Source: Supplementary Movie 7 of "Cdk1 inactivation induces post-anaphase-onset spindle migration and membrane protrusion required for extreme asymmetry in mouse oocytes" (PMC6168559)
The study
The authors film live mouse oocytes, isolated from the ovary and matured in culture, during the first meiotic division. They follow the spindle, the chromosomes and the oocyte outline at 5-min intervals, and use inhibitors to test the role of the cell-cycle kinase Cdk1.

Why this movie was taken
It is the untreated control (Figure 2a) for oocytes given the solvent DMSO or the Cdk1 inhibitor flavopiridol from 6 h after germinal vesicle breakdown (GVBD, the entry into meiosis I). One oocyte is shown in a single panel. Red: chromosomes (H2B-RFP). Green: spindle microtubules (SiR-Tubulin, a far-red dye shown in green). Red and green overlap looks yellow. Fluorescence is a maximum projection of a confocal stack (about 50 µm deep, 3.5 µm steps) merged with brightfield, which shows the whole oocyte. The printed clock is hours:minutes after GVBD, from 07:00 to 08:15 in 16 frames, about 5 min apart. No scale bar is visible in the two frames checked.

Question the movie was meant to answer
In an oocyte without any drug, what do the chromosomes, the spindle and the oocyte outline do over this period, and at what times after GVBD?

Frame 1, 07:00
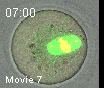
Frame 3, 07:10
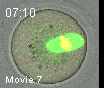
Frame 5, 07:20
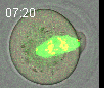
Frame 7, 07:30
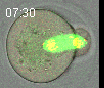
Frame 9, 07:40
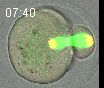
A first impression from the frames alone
One small chromatin piece travels to each pole before general homologue separation, then sits at or beyond the pole tip. Seen: at 07:00 one small H2B-RFP piece lies between the equatorial mass and each pole. Both move outward together, reach the pole tips by 07:10-07:15, and later extend past the strong SiR-Tubulin signal. Their mutual distance grows faster than the spindle lengthens, so they are not just carried by stretching. The main mass stays single until 07:15. Known: a homologous pair without a crossover, or one that lost arm cohesion early, can bi-orient poorly and be pulled apart as univalents. Inference: the near-mirror paths suggest two partners of one small pair. It is notable that anaphase still starts promptly with chromosomes at the poles, which fits a permissive oocyte checkpoint. Pairing is a guess from a projection.

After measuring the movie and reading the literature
One chromosome pair may separate before the rest
In one untreated young mouse egg cell, two small pieces of chromatin, perhaps the two halves of one chromosome pair, moved in mirror image to opposite spindle ends before the other chromosomes visibly separated.

What could not be tested comes first: the film is a saturated 2D projection that starts after the two pieces have parted. It cannot count chromosomes, show kinetochores or identify the pieces. The finding is one oocyte, and none of four other dividing oocytes opened shows it.

In the first meiotic division an oocyte holds its chromosome pairs at the spindle centre, then pulls partners apart. In this untreated control, one small piece of chromatin already lies in each half of the spindle while the rest is a compact plate.

The observation holds. The pieces are 3-6 pixels and about as bright as the main chromosomes; the same threshold outside the spindle never gives more than 2 pixels. They move as a mirror pair, from 12-13 pixels either side of centre at 07:00 to about 19 at 07:15, their midpoint within about a pixel of the plate. Their separation grows 48% while the spindle grows 16-21%, depending on threshold, so they travel through it. The main mass splits visibly at 07:20 but is already broader at 07:15. The claim that they sit beyond the pole shrinks to at most a pixel outside the displayed tubulin.

The interpretation is plausible but unproven. Equal size, timing and symmetry favour partners of one pair. Two unrelated chromosomes, single chromatids or fragments remain possible. This spindle is already elongating from 07:00, whereas Movie 8's stays steady until its plate loosens. The pieces may thus be the first released in an uneven anaphase, not a pair that lacked a crossover. The checkpoint inference is untested: pieces each held properly by one pole might not signal.

Among controls, Movies 1, 2, 3, 4 and 8 show no comparable polar pieces, but only Movie 8 is a close match. The searched passages of the paper and its supplement do not mention them. Fig. 2a appears to show this oocyte with a clock about 20 minutes later, at a resolution that hides the pieces.

The nearest known result, Sakakibara et al., shows single bivalents in aged mouse oocytes hyperstretching and falling into univalents before anaphase, while young oocytes had none. A preprint found no univalents in young adult mice and excess cohesion in juveniles. Both count against this reading in 3-4-week-old mice. Division despite rare achiasmatic chromosomes is established. What is left as new is one possible case at an unexpected age: real in the pixels, unreported, of modest interest. Three-dimensional kinetochore tracking from prometaphase would decide it.

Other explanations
1. Uneven start of normal anaphase: the spindle is already elongating from 07:00 (33.8, 36.0, 37.1, 39.1 px) whereas Movie 8's stays at 30-32 px until its plate loosens, so the pair may simply be first released. Shares the pairing but makes it ordinary. Against: at 07:00 the pieces are already about 20 um apart with a compact plate. About 17%.
2. Two unrelated unaligned chromosomes or bivalents, one near each pole. Against: small size, mirror timing, midpoint on the plate. Not excluded; chromosomes cannot be counted in a saturated projection. About 14%.
3. Two single chromatids, fragments or a minichromosome. 3-6 px cannot separate these from a small homologue. About 10%.
4. Non-chromosomal H2B-RFP or a pole-body signal. Against: no pole spots in other movies; the pieces move from inside the spindle to the tips. About 4%.
5. Noise or stretching of the spindle: rejected by checks. A position outside the spindle in depth is not excluded, though coordinated axial motion makes it unlikely.

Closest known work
NEAREST, opened by passages: PMC4507009 (Sakakibara 2015). Same: live mouse oocytes, a single bivalent hyperstretches and separates before anaphase I. Differs: aged mice, 3D kinetochore tracking, bias to sister predivision, no univalents in young oocytes. It also cites weakly associated bivalents segregating normally. Left as new: only that a similar-looking event may occur in one juvenile control oocyte, with the pieces going to opposite poles.
PMC3898714 (opened by passages): meiosis I is unaffected by rare achiasmatic chromosomes and a single unpaired X; covers the checkpoint part. Differs: engineered cohesin loss and Mlh1 mutants.
PMC4755749 (opened by passages): bivalents fall into univalents in human oocytes, more with age; 95% of univalents central, not polar.
PMC13192740 (2026 preprint, opened by passages): juvenile mouse oocytes have excess cohesion and lagging; univalents never seen in young adults. This counts against simple cohesion loss here.
PMC3220673: abstract in search results only, not opened.

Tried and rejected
Noise: at most 2 px outside the spindle. Carriage by stretching: 48% against 16-21%. 'Beyond the tip' as a real position: reduced to about 1 px. Chromosome counting by summed red: not attempted, display saturated. Fig. 2a as an earlier time point: uninformative, its matching panel misses pieces the movie shows. Movie 1's detector found small pieces beside a loose plate at 05:30, but closer to the plate (about 5-7 px from centre in a spindle of about 30 px), not polar. One hand-entered left-piece position at 07:25 was wrong by a few pixels in one profile of; the automatic position (-20.0) is used instead. Literature: nine searches of titles and abstracts found no report of one pair leading anaphase I in young control mouse oocytes; the search is limited to open papers.

